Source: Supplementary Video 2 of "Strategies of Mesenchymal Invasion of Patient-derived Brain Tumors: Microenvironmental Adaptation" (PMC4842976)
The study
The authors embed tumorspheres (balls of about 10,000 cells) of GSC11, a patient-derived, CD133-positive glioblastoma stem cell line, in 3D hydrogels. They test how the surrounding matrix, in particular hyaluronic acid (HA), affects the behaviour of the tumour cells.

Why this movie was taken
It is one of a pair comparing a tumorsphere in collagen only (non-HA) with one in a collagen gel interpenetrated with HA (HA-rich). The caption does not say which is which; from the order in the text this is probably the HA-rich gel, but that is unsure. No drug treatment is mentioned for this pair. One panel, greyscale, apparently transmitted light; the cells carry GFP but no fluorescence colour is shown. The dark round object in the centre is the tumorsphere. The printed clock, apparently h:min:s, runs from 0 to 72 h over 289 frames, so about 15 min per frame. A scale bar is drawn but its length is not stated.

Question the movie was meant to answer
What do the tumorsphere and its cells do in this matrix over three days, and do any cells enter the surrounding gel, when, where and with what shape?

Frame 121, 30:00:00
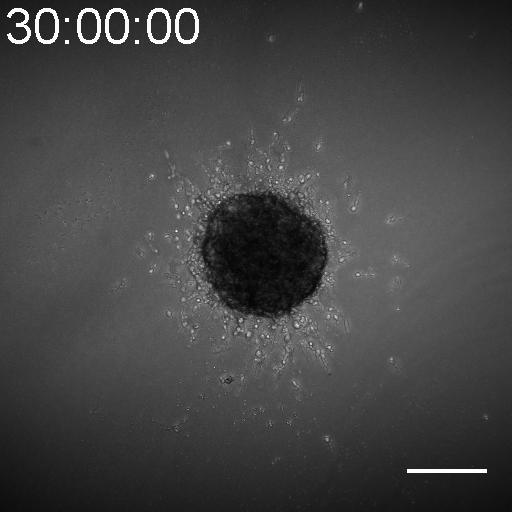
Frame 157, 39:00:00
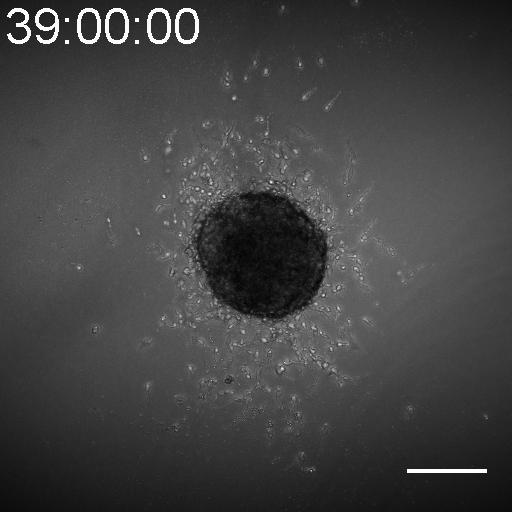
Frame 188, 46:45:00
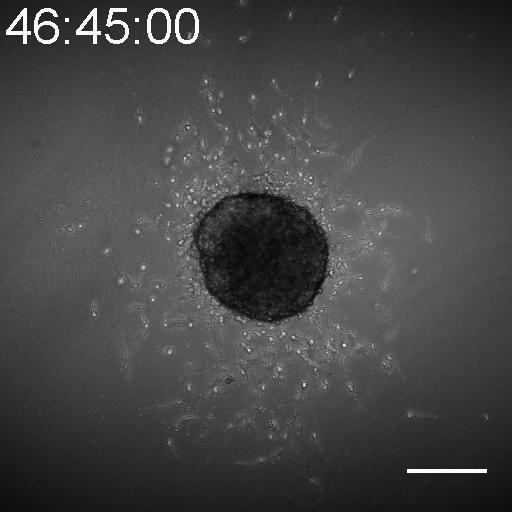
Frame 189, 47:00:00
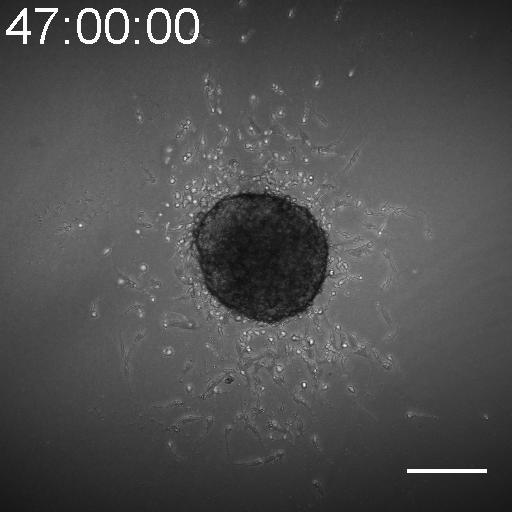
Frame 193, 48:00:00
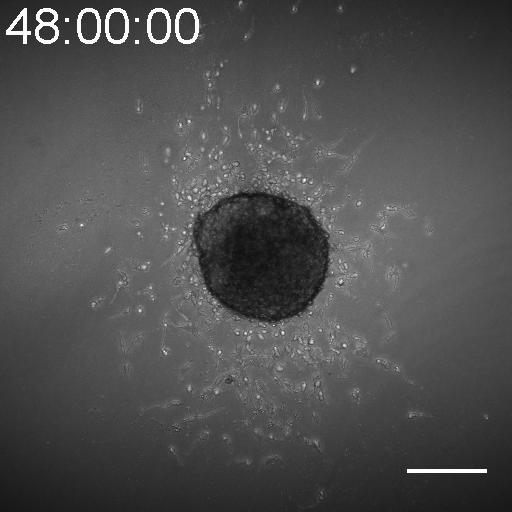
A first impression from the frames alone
The shedding rim changes from bumpy and cellular to a smooth, dark, continuous border. Seen: at 0 to 12 h individual rounded cells are resolved along a knobbly rim. From roughly 30 to 45 h a dark continuous contour replaces it and persists to 72 h, while adjacent gel on the right and lower right becomes sparse. Inference: after the loosely held cells leave, the remaining rim cells may flatten, tighten adhesion or deposit matrix, forming a tension-bearing shell that slows release. This would make invasion self-limiting at its source, with a mobile subset leaving and a cohesive remainder sealing. Alternatives are a steeper edge as the sphere thickens, a focus change, or simply loss of the overlying cells that blurred the edge.

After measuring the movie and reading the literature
Tumour ball's edge smooths as cells leave
In one film, the bumpy edge of a small ball of brain tumour cells becomes a smooth, dark outline during the second day while cells crawl out of it, but whether that outline holds cells in could not be tested.

What could not be tested comes first. There is no z-stack, no stain and no valid measure of how fast cells leave, so the proposed sealing of the rim is neither shown nor refuted.

What is seen is firm for one sphere. It starts with a knobbly edge of round cells and sheds cells from the first hours. By the third day it has a smooth, continuous dark outline. Roughness halves, and 12 of 12 sectors end with a dark trough that half-forms between 31 and 50 h. The darkest band, 2-4 px inside the edge, loses about 30% of its brightness. The interior meanwhile brightens strongly, from 0.29 to 0.47 just inside and from 0.06 to 0.28 in the core, and projected area grows 53%. So the outline stands out both because it darkens and because the ball behind it clears.

The plainest reading is that loose round cells leave and a broader, clearer ball shows its steep flank as a refracting edge. That is inference. Flattening or tightening of the outer cells would look the same at this resolution. Focus is an unlikely sole cause: fixed debris sharpens in the first 18 h but has no trend during the change, and blurring early frames moves the trough the wrong way. A shift of the sphere in focus remains possible.

Evidence on sealing is mixed. For it, cells beside the rim fall from about 64 to 37, tracked outward crossings fall from 42 to 16 per 6 h, and near-rim texture and trough move oppositely in time (r -0.68). Against it, the tracking failed on the companion movie, where cells outside rose from 69 to 419 with almost no net flux; trough depth and neighbouring cells do not match across sectors (rho 0.08); and which comes first depends on the threshold, 7 of 10 sectors each way. The lower left keeps many cells beside a smooth rim. Exhaustion of the mobile cells fits equally.

The companion movie repeats the change weakly: its edge smooths but stays bumpier, and 6 of 12 sectors gain a shallow trough. Its upper-right arc darkens beside many cells, but they too thin later, so it does not separate the readings. With one sphere per gel and different starting sizes, hyaluronic acid cannot be credited.

The paper does not mention the rim, and its GFP core is saturated. Smooth, actin-rimmed boundaries that resist escape are known between cell lines. Only the time course is new. Actin, cadherin and nuclear shape in z-stacks at 6, 30 and 60 h would decide.

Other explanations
1. True remodelling of the outer cells (flattening, tighter adhesion or matrix), about 30%; with a barrier effect, about 5%. For: continuous band, smoothing, about 30% darkening of the band, trough half-rise before near-cell half-fall in 7 of 10 sectors (median 7 h). Against: with another threshold the near cells thin first in 7 of 10, one tie, two after; in video 1 the order is 2 of 4 each way. Rim cell shape is not resolved.
2. Focus or display alone, about 10%. Debris gains contrast over 0-18 h, then shows no trend (minimum 0.46-0.64); cell sharpness rises 0.20 to 0.23; blurring early frames makes the trough more negative. For it: slight sharpening, and a shift of the sphere's equator relative to the focal plane cannot be tested; sharpening was not simulated.
3. Sealed rim slows release. For: near-rim cells fall; tracked outward crossings 6 px out fall from 42 (24-30 h) to 16 (66-72 h), or 0.67 to 0.43 per near cell; net crossings at 40 px turn from positive (18-60 h) to -1 and -3; rim is brighter where near texture is higher, rho 0.29-0.52, none significant (p 0.085 or more). Against: the tracking failed its positive control (video 1 cells rose 69 to 419 with net flux near zero), mean radial steps near the rim were about zero throughout, and many cells remain beside the smooth lower-left rim. Depletion of motile cells predicts the same fall.

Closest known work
Nearest: PMC11078555 (opened). Same: a smooth boundary with a collective actin rim and tangentially elongated outer cells goes with high surface tension and little escape, a rough boundary with escape. Differs: compared between breast cell lines, not over time in one shedding glioblastoma sphere. Left as new: only the time course, in one sphere, without molecular evidence.
PMC11069407 (opened): GL261 glioblastoma spheroids have peripheral actin and N-cadherin; early times.
PMC3184095 (opened): fibronectin assembly lowers glioblastoma dispersal; on plastic.
PMC6896086 (opened): dispersing and core glioblastoma cells differ in transcriptome at 24 h.
PMC5993719 (opened): nuclei lie parallel to the surface of free spheroids, lost in agarose.
PMC13768457 (opened): aggregates compact before invading; opposite order.
PMC2270258 (opened): glioma spheroid in collagen, 12 h.

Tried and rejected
Blurring early frames as a model of focus loss: wrong sign. Repeated frames: no near-identical neighbours. Tracked crossings as release rate: failed positive control. Order of rim change and thinning: flips with the metric. Sector match between rim and neighbouring cells: not significant. My earlier argument that an arc in video 1 darkens without thinning is withdrawn: near-rim texture in those sectors falls from its peak at 52-55 h, though it stays higher than in main. Searches found no report of this time course among open papers.

